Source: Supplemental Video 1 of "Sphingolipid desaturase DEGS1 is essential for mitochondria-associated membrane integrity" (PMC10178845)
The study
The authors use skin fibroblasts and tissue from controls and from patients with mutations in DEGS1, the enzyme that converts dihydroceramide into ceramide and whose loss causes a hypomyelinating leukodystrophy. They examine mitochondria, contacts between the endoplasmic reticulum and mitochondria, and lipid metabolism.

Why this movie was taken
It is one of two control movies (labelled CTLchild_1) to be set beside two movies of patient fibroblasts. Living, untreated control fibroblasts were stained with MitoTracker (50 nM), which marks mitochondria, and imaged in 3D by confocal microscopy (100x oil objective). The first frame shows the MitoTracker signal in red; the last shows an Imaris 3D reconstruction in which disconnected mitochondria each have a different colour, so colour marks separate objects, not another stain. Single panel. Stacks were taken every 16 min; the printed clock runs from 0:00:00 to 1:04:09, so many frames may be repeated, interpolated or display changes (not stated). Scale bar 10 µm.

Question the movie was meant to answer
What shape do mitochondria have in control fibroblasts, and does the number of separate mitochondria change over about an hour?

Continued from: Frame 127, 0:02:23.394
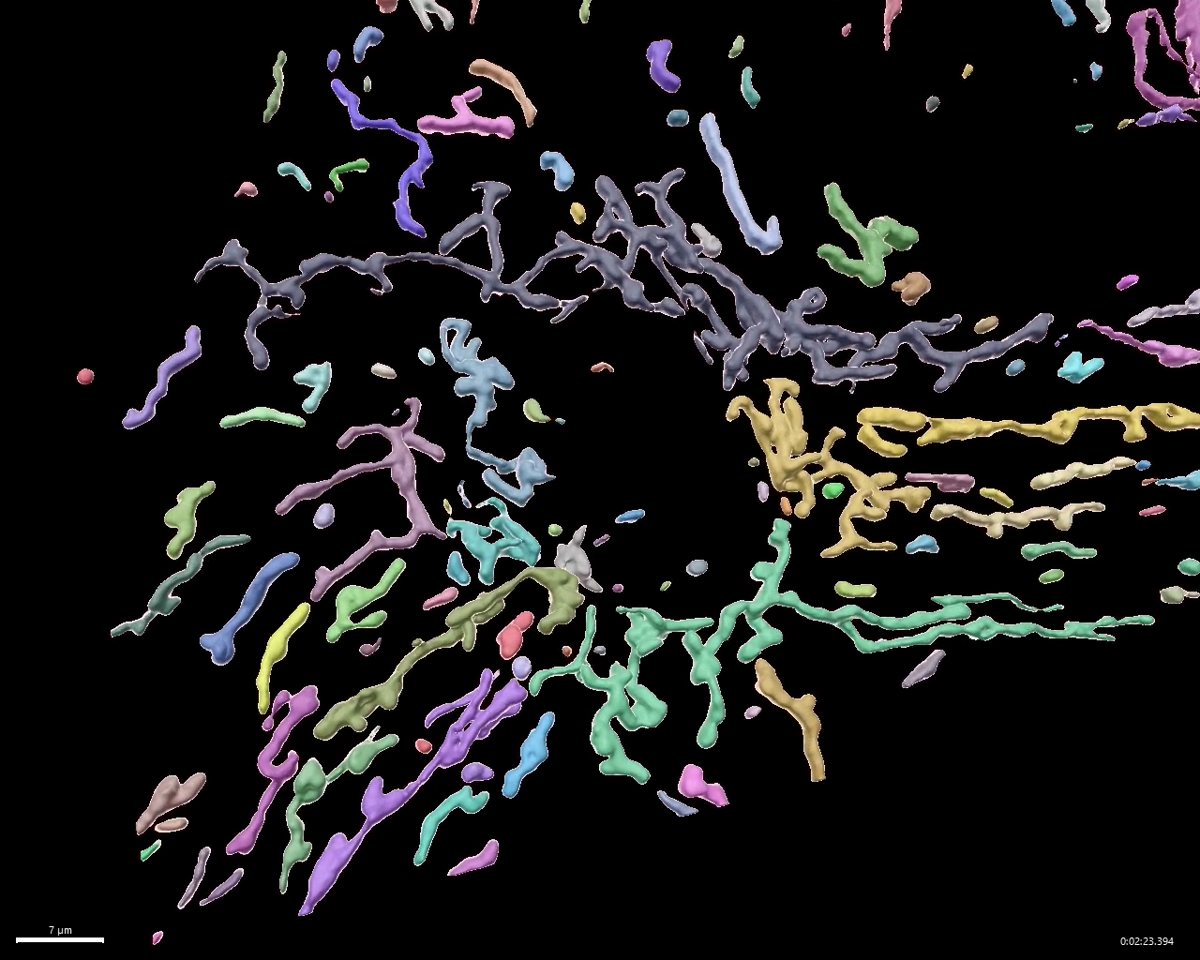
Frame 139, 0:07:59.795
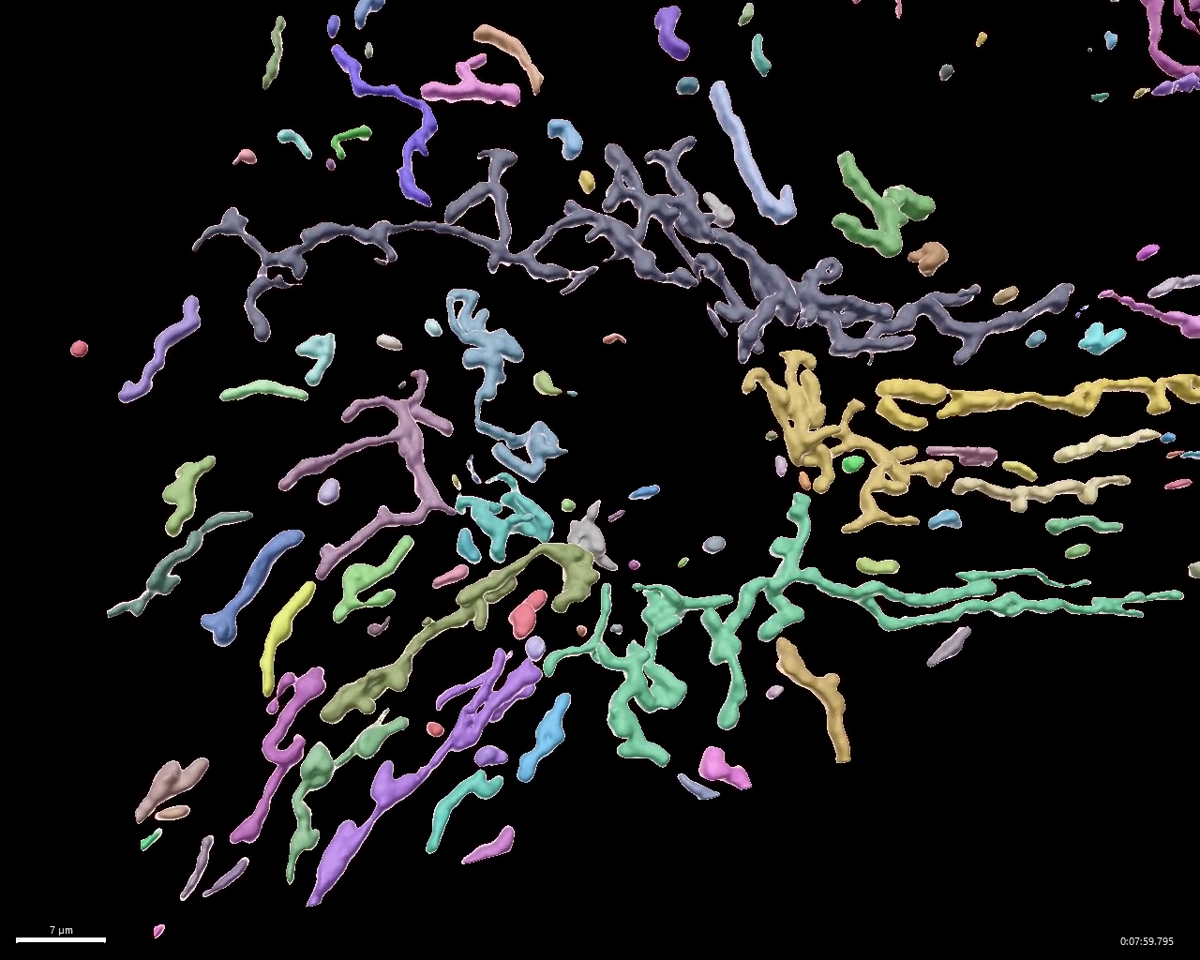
The mitochondria again show no remodelling: over these five and a half clock minutes every network, rod and dot keeps its outline, breaks and neighbours, with only a slight shift and enlargement of the view. Such fixity still points to the first stack being held, so it is no evidence that fusion and fission are balanced or slow in these control cells.

One site beside the lower nuclear space is worth following. An upright arm of the lower perinuclear network ends within about 1 µm of a small rod and of the branched cluster above it. If mitofusins and OPA1 joined these neighbours, two large networks could share membrane and matrix, yet the object count would fall by only one or two. Equally, they may already be linked by a thread too dim for the surface to capture. Count alone would therefore be a poor measure of connectivity here; the size of each network matters too.

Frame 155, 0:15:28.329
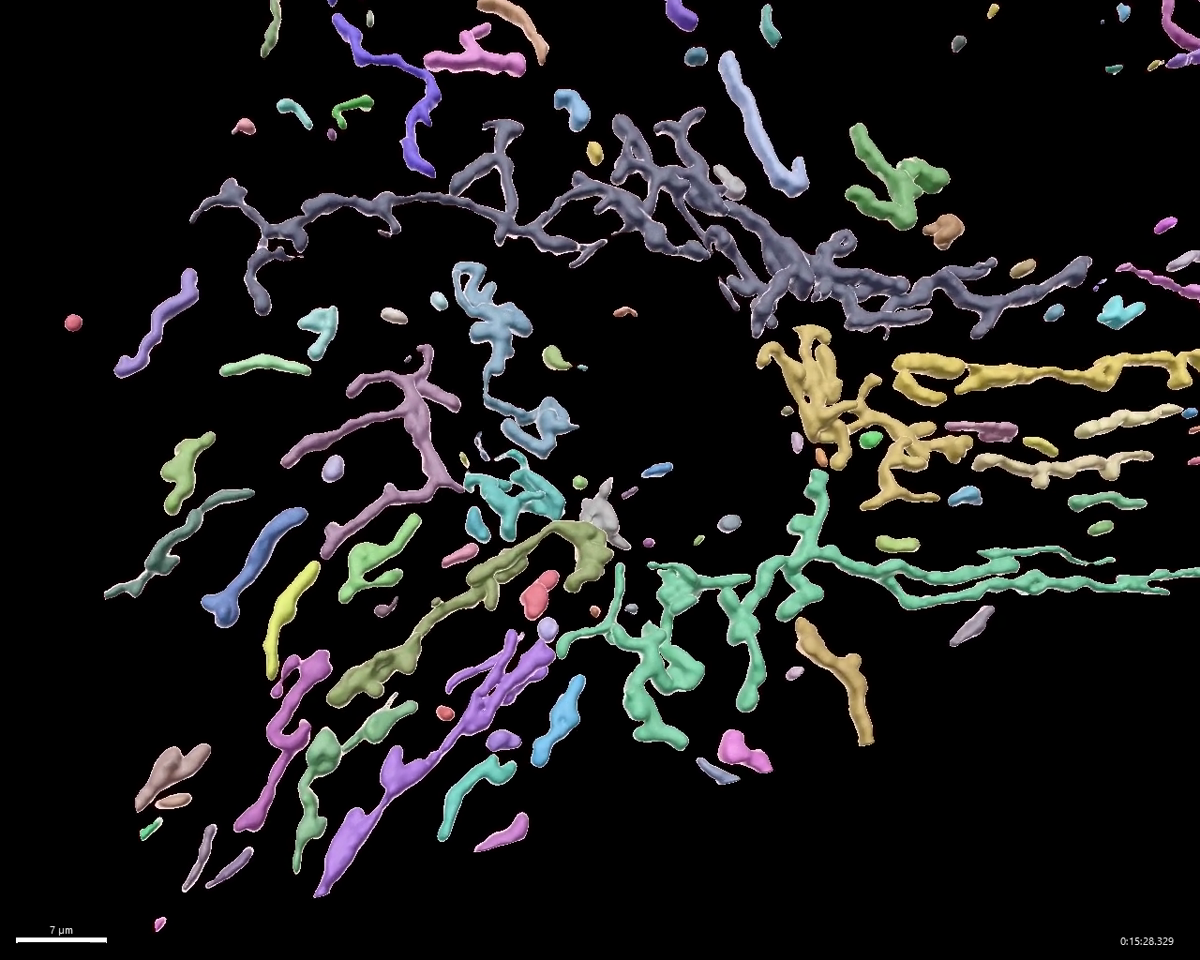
The mitochondria show no remodelling: every network, including its loops and free ends, every rod and every small dot is the same as seven and a half clock minutes ago, apart from a continued slight turn of the view. With the clock just short of 16 min, this is almost certainly still the first stack, so the comparison that could show net fusion, fission or movement has yet to come.

One arrangement in the cell's extension deserves checking then. The two long arms of the lower perinuclear network separate near the nuclear space, then run side by side with only a narrow gap between them; the upper arm thins to a thread and ends before its neighbour does. They may follow the same microtubule bundle, so sideways contact and fusion would be easy. If it happened, it would close the fork into a loop without changing the count, because the arms are already joined near the nuclear space.

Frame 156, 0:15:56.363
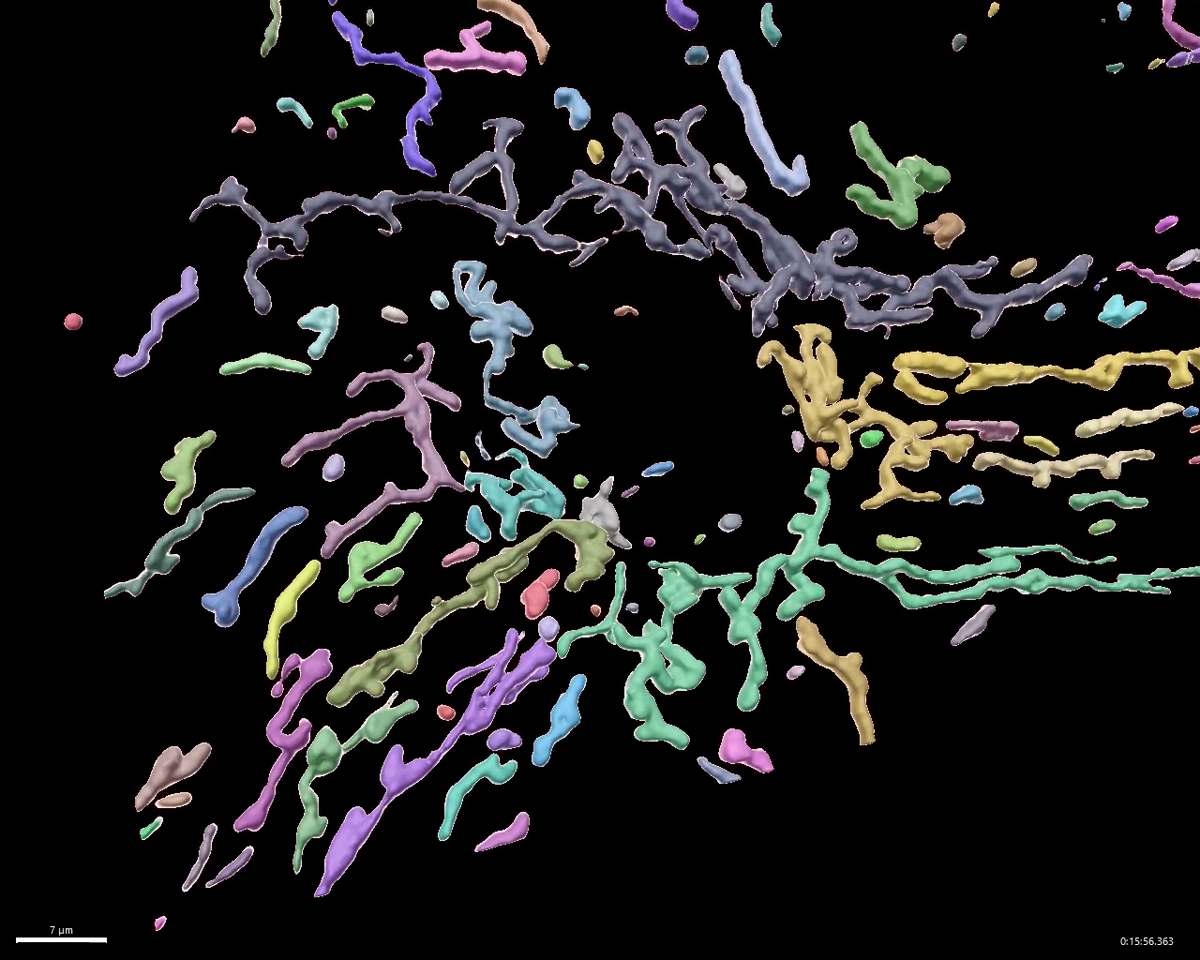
The mitochondria show no remodelling over these 28 clock seconds: the arching network, the branched cluster beside the nuclear space, the parallel tubules in the cell's extension and the small dots all keep their shapes, ends and gaps. If the hour is divided into four equal intervals, the second stack falls at about 16:02, so this is probably still the first and says nothing about fusion or fission rates.

The two long arms of the lower perinuclear network still form an open fork. A single DRP1-driven cut through either arm would release a separate mitochondrion and raise the count by one, whereas sideways fusion between the arms would leave it unchanged. The fork is therefore a place where a division could show in the count and a fusion could not.

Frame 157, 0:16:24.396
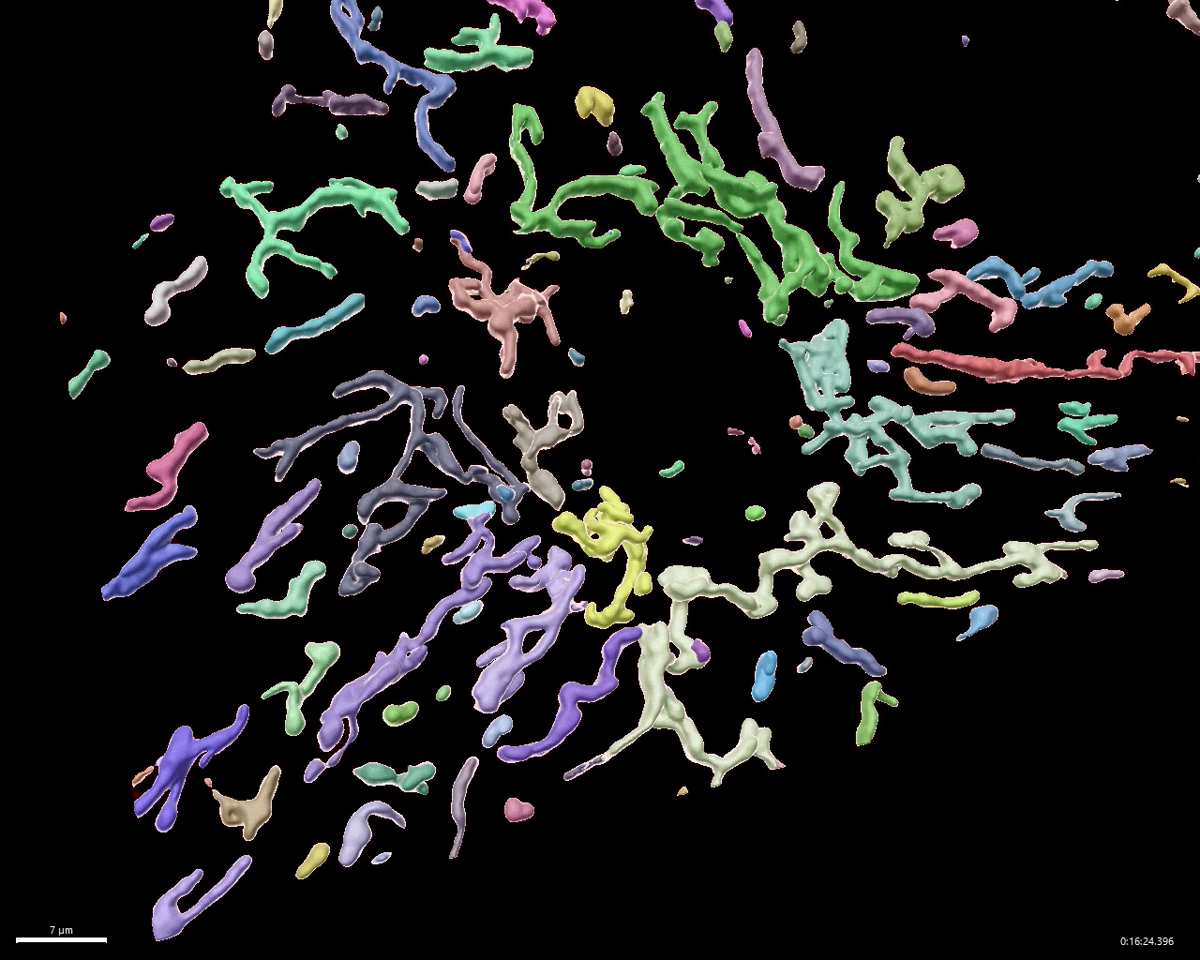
The mitochondrial network has remodelled, and this is evidently the second stack: the change accumulated over about 16 min, not the 28 clock seconds since the last view. Object colours are reassigned, so only shape and position can link the stacks.

The network arching over the nuclear space is now divided by a clear gap, with smaller pieces separate at its outward end. DRP1-driven fission is plausible, but the bridge was thin and may simply have fallen below the surface threshold. Meanwhile, the branched network on the opposite side of the nucleus keeps its trunk and upper arms but gains connected branches where separate neighbours lay, as fusion or close apposition would produce. The lower perinuclear network's long outward fork is shorter, with no obvious long fragment beyond it, so retraction, movement or lost signal fits better than one simple cut.

Connections thus appear both lost and gained, while tubules still predominate.

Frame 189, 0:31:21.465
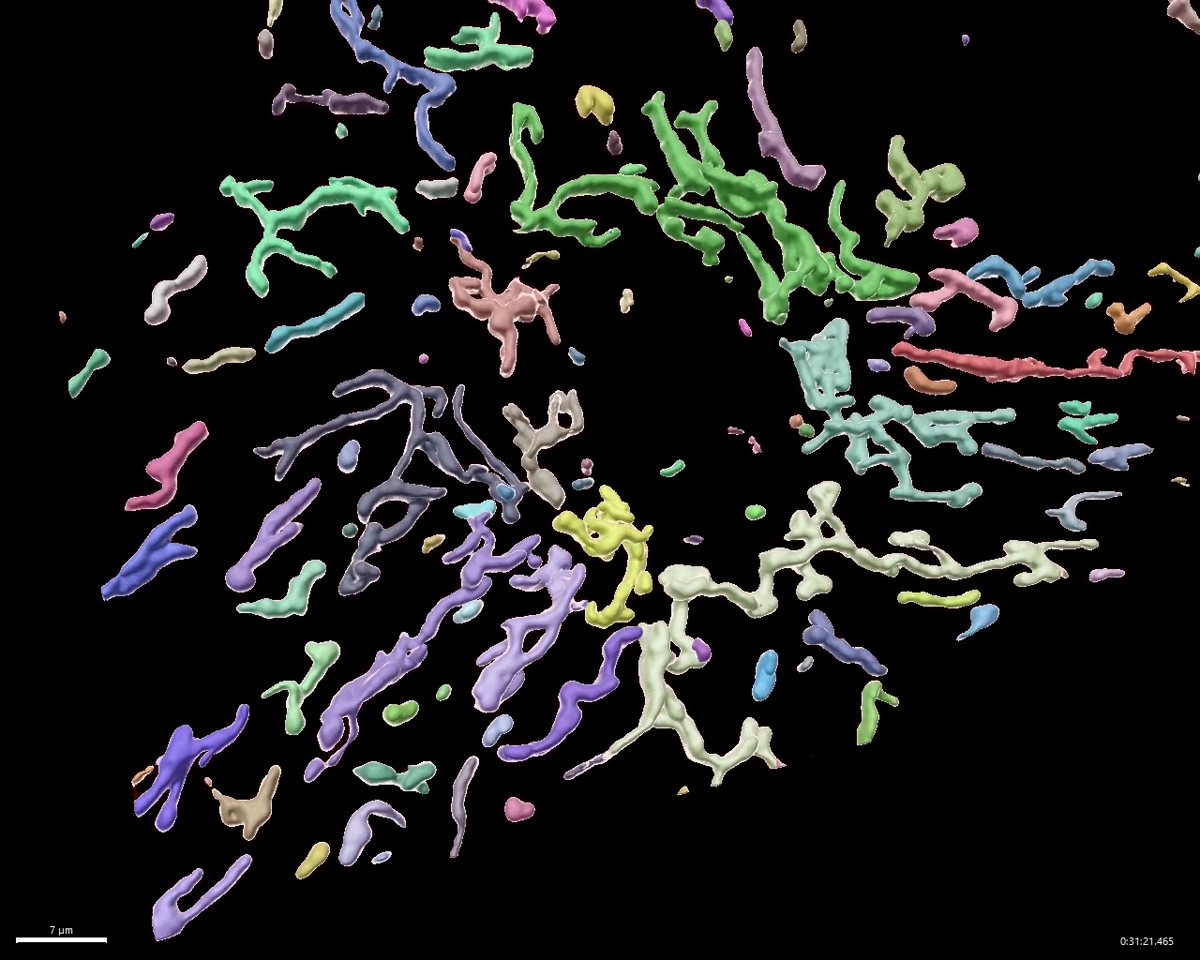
The mitochondria show no remodelling over these 15 clock minutes: every network, rod and dot, even the tiny ones over the nuclear space, keeps its shape, gaps and neighbours. This is almost certainly the second stack being held until the third, due near 32 min, so the stillness does not mean that fusion and fission stopped after the first interval.

The held stack offers two sites to check next. Beside the nuclear space, one network includes a flat, perforated plate with tubular arms. Fibroblast mitochondria are usually tubules, so the plate is probably several crowded tubules merged by the surface fit, and its splitting later would be weak evidence of fission. Farther out, a slender rod begins within about 1 µm of one of that network's arms, nearly in line with it. It could be a product of earlier division or a neighbour on the same microtubule track; if the two join, fusion would be plausible but not proven.

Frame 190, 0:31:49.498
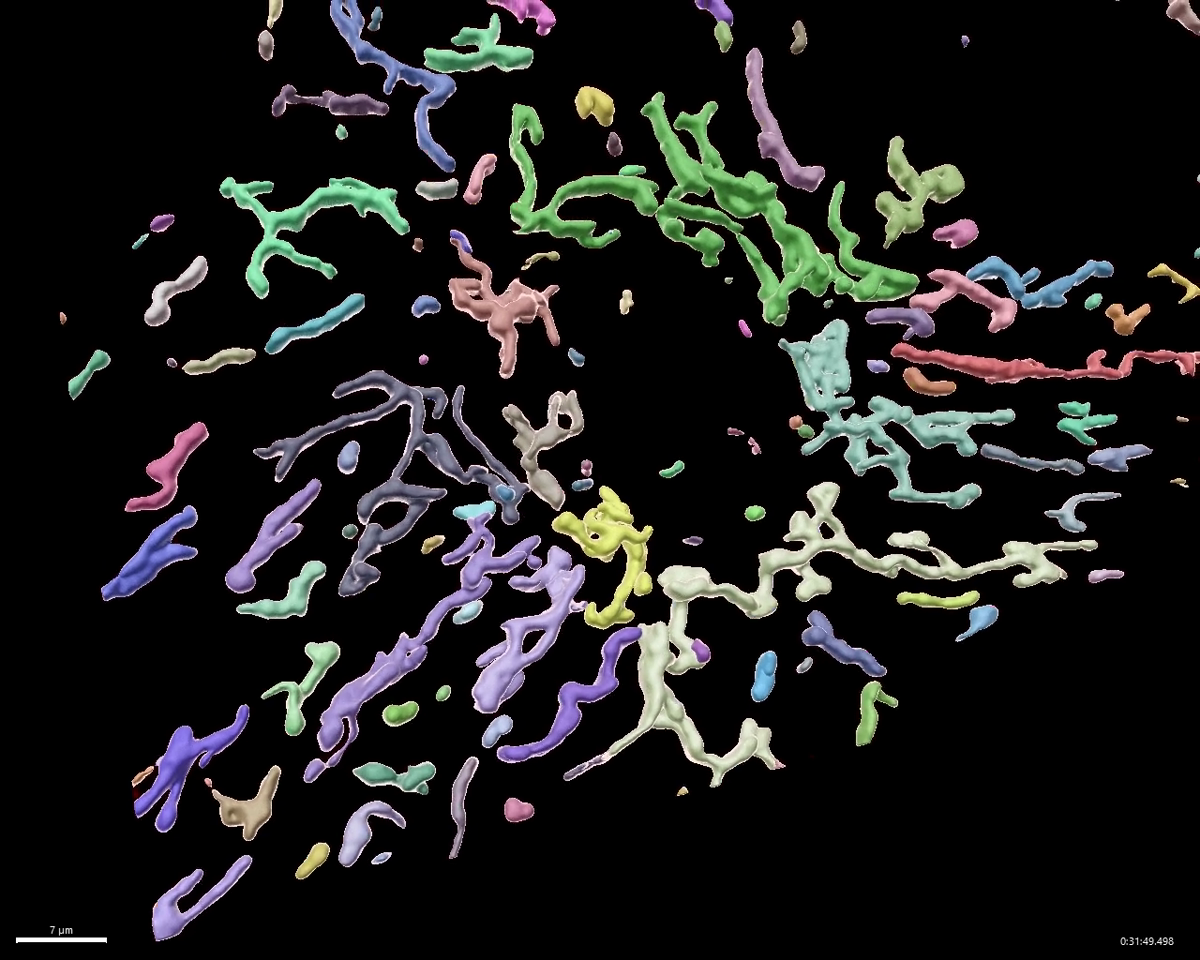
The mitochondria show no remodelling over these 28 clock seconds: the perforated plate and its arms, the slender rod beyond them, the networks around the nuclear space and the tiny dots within it all keep their shapes and gaps. This is probably still the second stack, with the third due at about 32:04, so the interval says nothing about fusion or fission rates.

Two small round mitochondria beside the plate-bearing network appear to touch each other and lie close to one of its arms, yet the reconstruction counts them as separate. They may sit at different depths, or mitofusins could be tethering them without fusion having joined their membranes. Across the nuclear space, two tapered tubules of the large arching network meet at a very narrow neck. If the next stack shows a gap there, fission would be possible, but a slight loss of MitoTracker signal could break so thin a link equally well.

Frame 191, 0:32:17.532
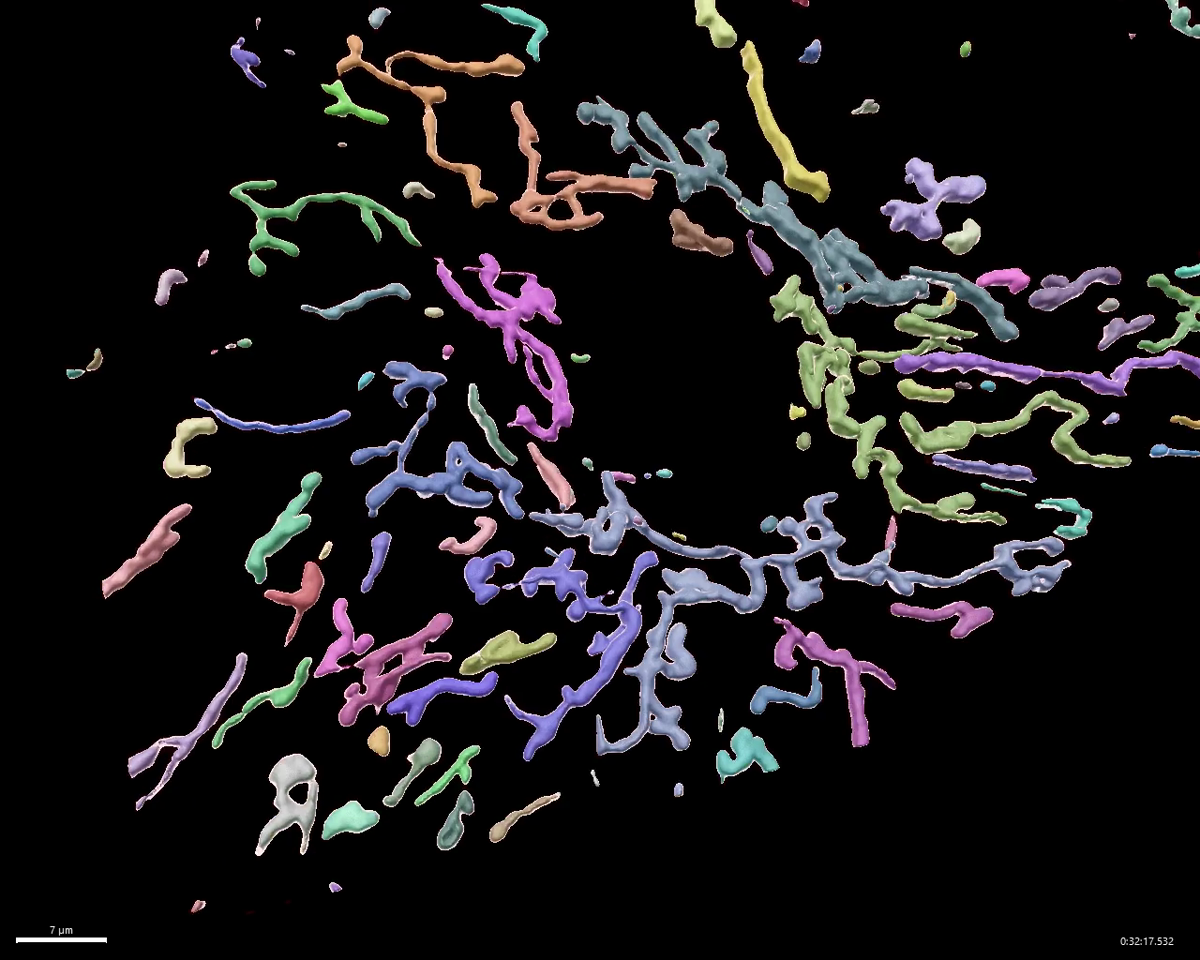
The network has remodelled again in what is evidently the third stack, so this is about 16 min of net change, not 28 seconds. Connections were both lost and gained. The arching network has lost its outer looped part, not at the thin neck noted earlier but about 6 µm outward, where a rounded tubule end joined the rest. Near the neck, the tapered branch has gone and two short pieces, one of them tapering, lie free along the nuclear edge. DRP1-driven fission could explain both sites, although lost signal at thin links remains possible.

On the opposite side of the nucleus, two formerly separate neighbours appear to form one looped network. The lower perinuclear network now continues through a long, thin tubule to a branched cluster where another separate network lay. Fusion is plausible for both, perhaps with motors drawing out the thin tubule.

Toward the cell's margin, two thick, branched strands have given way to several shorter pieces, while a slender tubule lies just beyond where another network lost an arm; breakage and displacement could explain it, but identity is uncertain. The perforated plate now looks more tubular, supporting merged crowding. Tubules still predominate.

